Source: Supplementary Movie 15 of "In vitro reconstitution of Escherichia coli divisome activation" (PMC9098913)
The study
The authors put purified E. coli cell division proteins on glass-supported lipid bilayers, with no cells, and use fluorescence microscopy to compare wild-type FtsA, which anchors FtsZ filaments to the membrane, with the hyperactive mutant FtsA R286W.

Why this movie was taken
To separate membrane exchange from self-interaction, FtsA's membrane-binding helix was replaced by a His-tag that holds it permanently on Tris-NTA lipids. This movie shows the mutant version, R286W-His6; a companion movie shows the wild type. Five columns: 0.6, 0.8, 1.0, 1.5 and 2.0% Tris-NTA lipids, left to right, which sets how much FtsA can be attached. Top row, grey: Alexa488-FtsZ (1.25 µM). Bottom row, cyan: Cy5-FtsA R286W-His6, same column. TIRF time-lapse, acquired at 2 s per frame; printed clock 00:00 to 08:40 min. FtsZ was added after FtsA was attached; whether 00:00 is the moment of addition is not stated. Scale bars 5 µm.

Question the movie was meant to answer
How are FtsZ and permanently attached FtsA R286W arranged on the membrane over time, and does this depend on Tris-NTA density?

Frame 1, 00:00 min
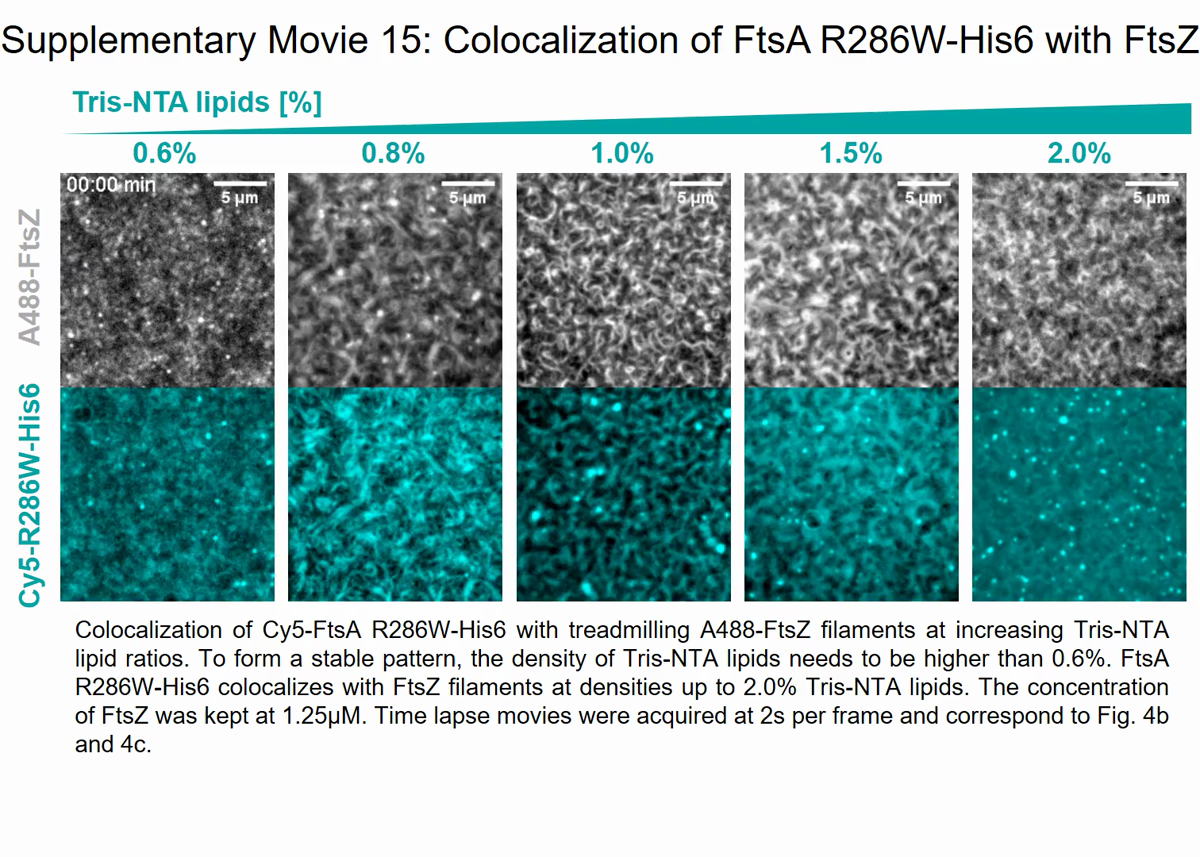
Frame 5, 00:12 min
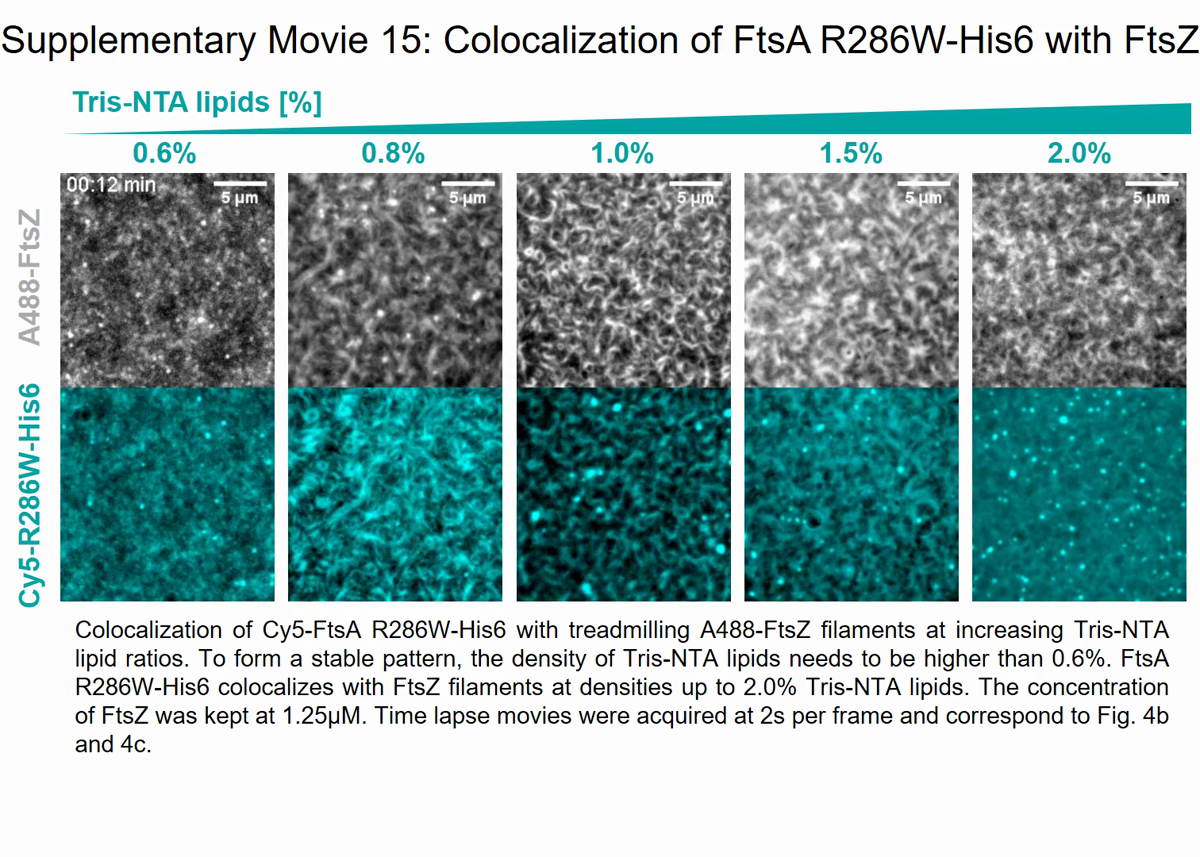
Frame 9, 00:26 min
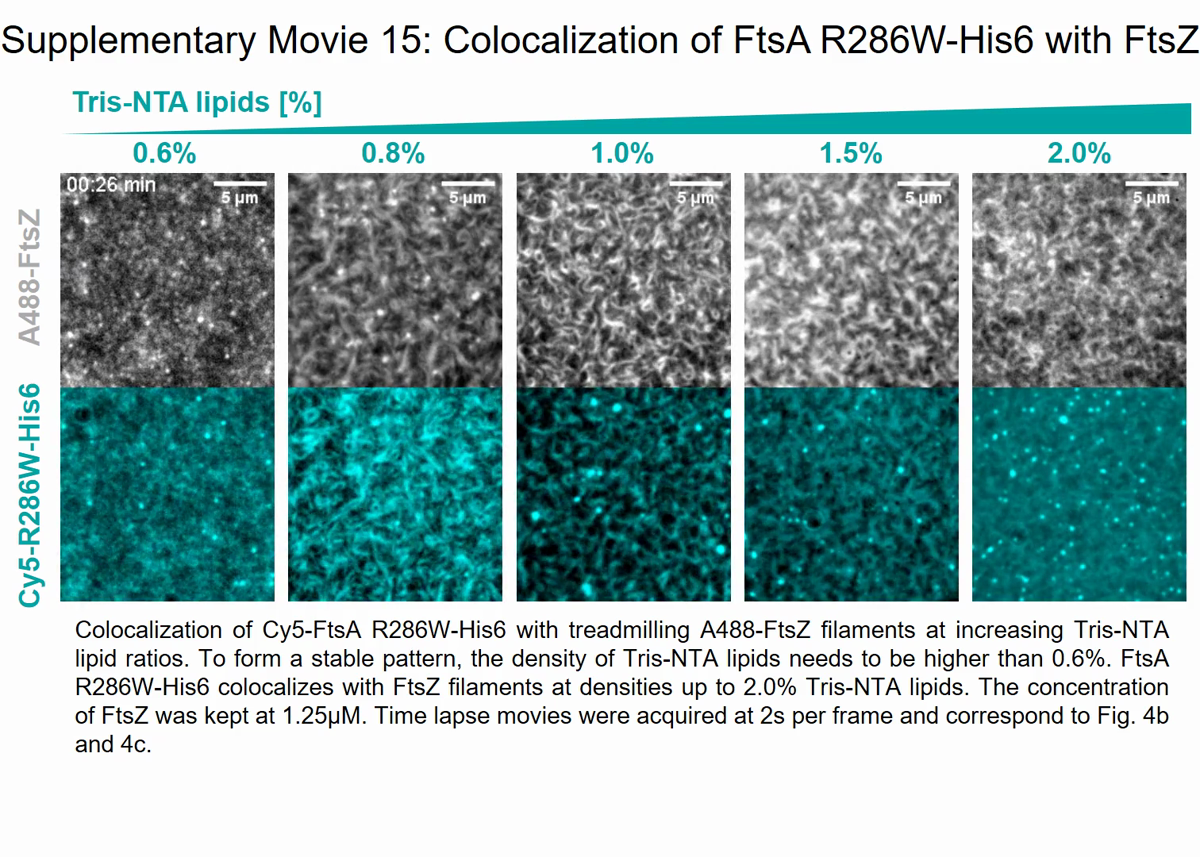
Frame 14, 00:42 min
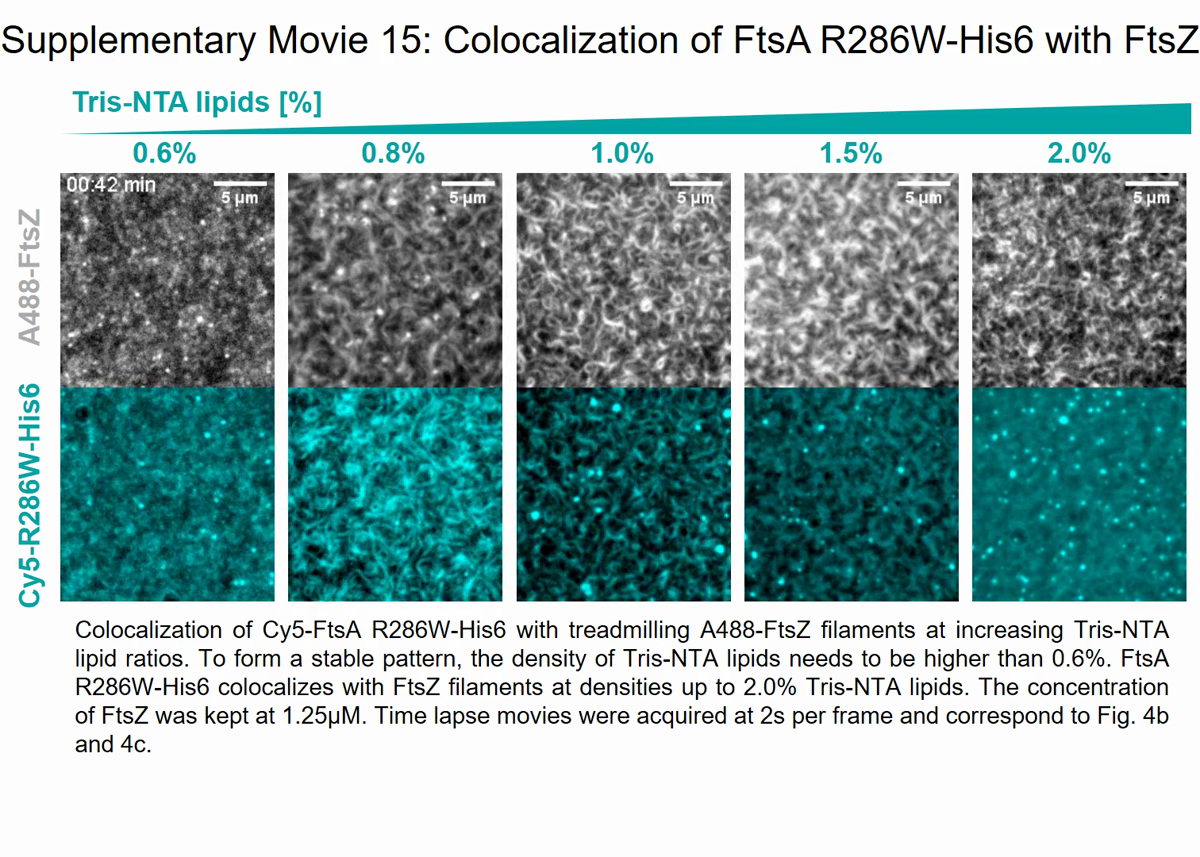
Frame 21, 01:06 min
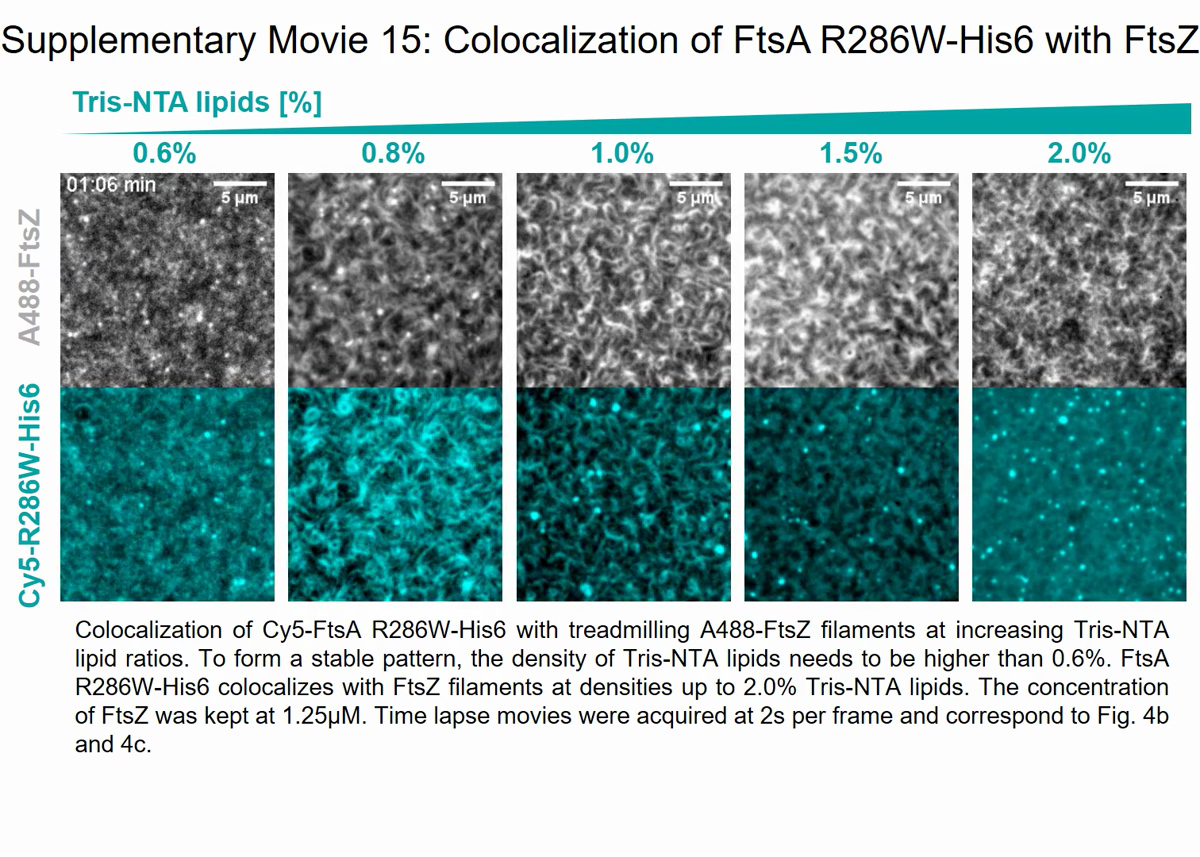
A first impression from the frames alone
FtsZ pattern persistence peaks at intermediate anchor density instead of changing steadily. Over about 100 s the FtsZ pattern keeps a correlation of about 0.2 at 1.0%, 0.8 at 1.5% and 0.1 at 2.0% (values from the summary). At 1.5% the bundles and dark gaps largely hold their places, while the meshes on either side turn over. If more tethers simply held filaments more firmly, 2.0% should be the slowest. One inference is that an intermediate density favours lateral alignment into self-renewing bundles, while excess FtsA crowds the membrane and keeps filaments short and separate. Confounds are one field per density, stronger haze and uneven illumination at 1.5%, and possibly different playback rates between columns.

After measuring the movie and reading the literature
One membrane's filament pattern stays put longer
In one of five membranes, each filmed once, the network of the bacterial division protein FtsZ kept its layout for minutes, but across anchor densities the persistence zigzags rather than peaking once, and it does so similarly with wild-type FtsA, so a single best density is not supported and the cause is untested.

What could not be tested comes first: there is one field per density, with no second 1.5% field without FtsN, no subunit lifetimes, and no measure of filament length or bundling. Cause and mechanism are therefore untested.

FtsZ filaments on a membrane treadmill, and the network they form can rearrange or keep its layout. The first reader saw that with permanently tethered FtsA R286W the layout lasts longest at 1.5% Tris-NTA, and inferred an intermediate optimum for bundling.

The contrast is real in these fields. Over 99 s the FtsZ pattern keeps a correlation of 0.82 at 1.5%, against 0.25 at 1.0% and 0.21 at 2.0%; after removing haze and shading, 0.74, 0.20 and 0.10. Six of six sub-areas agree. FtsZ still predicts the FtsA image 99 s later at 1.5% but hardly at 2.0%, so this is not static camera pattern. A several-fold playback error is unlikely: columns share an update rhythm and growing-end displacement is similar, 25-29 nm/s from 0.8 to 2.0%. That proxy is rough, scattering to 16-43 nm/s elsewhere, and frame-to-frame change at 1.5% is about half that at 1.0%, so whether treadmilling is normal there is open.

The single optimum is not supported. The first reading left out 0.8%, which is slower than 1.0%: the series is a zigzag. In the wild-type companion, 1.5% is again slower than 1.0 and 2.0% (2 of 2 movies), but not separable from 0.8%, so 1.5% is clearly slowest in 1 of 2. Wild-type FtsA is reported as barely overlapping FtsZ at 1.5%, and FtsA saturates near 1.5-1.66%, so FtsA density should hardly differ between 1.5 and 2.0%. Native R286W also has one outlying field. I infer chamber, preparation or session differences (about 50%). Against me, the same two densities are slow in both movies, which independent chamber noise would not predict; a real but complex density effect is about 20%, including about 10% for the proposed optimum.

In the source paper, Fig. 4 plots colocalisation, FRET and diffusion against Tris-NTA, and Fig. 1i plots FtsZ autocorrelation for native FtsA. I found no persistence-density plot; Supplementary Figs S1-S5 were unavailable. The nearest known result is ZapA, which makes the network persistent at unchanged treadmilling velocity. Surface density is known to set FtsZ regimes, with high density slow, opposite to the fast 2.0% field here. What is left as new is an unreplicated series.

By-product: the 0.8% FtsZ and FtsA crops are displaced by about 3-4 µm; they match at 0.85 once aligned.

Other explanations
A. Real dependence on Tris-NTA density, including a more complex one than a single peak: about 20%; the proposed single optimum with bundling and crowding: about 10% of the total. For: 1.5% slower than 1.0 and 2.0% in 2 of 2 movies. Against: second high at 0.8% in both movies, saturation between 1.5 and 2.0%, one field each; Movie 16 FtsA pattern at 2.0% is not faster than at 1.0% (weak, spots). 
B. Network age or time since FtsZ addition: about 15%. For: clock zero unstated, recording over 20 min, Cy5 mean at 1.5% falls 115 to 66 over the first 20 frames. Against: persistence at 1.5% stays 0.71-0.78.
C. Haze, uneven light, static pixels: under 5%. Contrast survives band-pass, masking and cross-camera tests.
D. Playback rate: about 5%. Same update rhythm, similar slopes in Movie 15. Against this dismissal: wild-type slopes spread 19-43 nm/s, and true intervals per column cannot be read.
E. Coarser structure alone: under 5%. Half-width 0.48 vs 0.38 µm, but 0.8% also has 0.48 µm and only about 0.47 correlation at 99 s.

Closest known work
Nearest: PMC6917738 (opened, passages): ZapA makes the FtsZ network about 4-fold more persistent without changing treadmilling velocity, switch-like. Same: layout persistence by autocorrelation. Differs: cause is a crosslinker, and the response is a switch, not a zigzag.
PMC9098913 (source, opened in part): persistence by autocorrelation for native FtsA and with FtsN; R286W slows reorganisation with treadmilling velocity unchanged. Differs: no tether-density series found.
PMC5979038 (opened, passages): membrane-targeted FtsZ gives vortices at intermediate surface density and jammed, slower bundles at high density. Surface density sets the regime, but high density is slow there, whereas 2.0% is fast here.
PMC6016244 (opened, passages): His-tagged ZipA on NTA lipids gives swirls at low and straight, apparently static arrays at 10% NTA; far higher NTA than here.
PMC5508204 (abstract in search only): FtsA minirings antagonise FtsZ bundling.
What is left as new: only an unreplicated persistence-versus-Tris-NTA series, one field per density.

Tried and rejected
Time-mean subtraction: similar decay in all columns, but zero crossings are set by the 58-frame window, so not used. First FtsZ-FtsA alignment search had too narrow a shift range and wrongly suggested unrelated 0.8% fields; corrected in a check. WT 1.5% over frames up to 90 contained a frozen stretch from frame 66; recomputed on frames 8-65. 0.6% columns are noisy and speckled; little weight. Displacement slope as a treadmilling speed: too scattered (16-43 nm/s) to claim unchanged treadmilling; an earlier wording that treadmilling goes on normally was narrowed, since difference amplitude at 1.5% is about half. Movie 16 FtsA at 2.0% persists more than at 1.0% (0.73 vs 0.36 at 100 s after masking), against a fast 2.0%, but static spots and bleaching make it weak. FtsA in Movie 15 at 2.0% also persists (0.66-0.77), probably from static spots. Movie 17 FtsZ at 1.5% with R286W and FtsN persists at 0.94 at 100 s; FtsN makes it no replicate, and a 1.5% contribution cannot be separated.

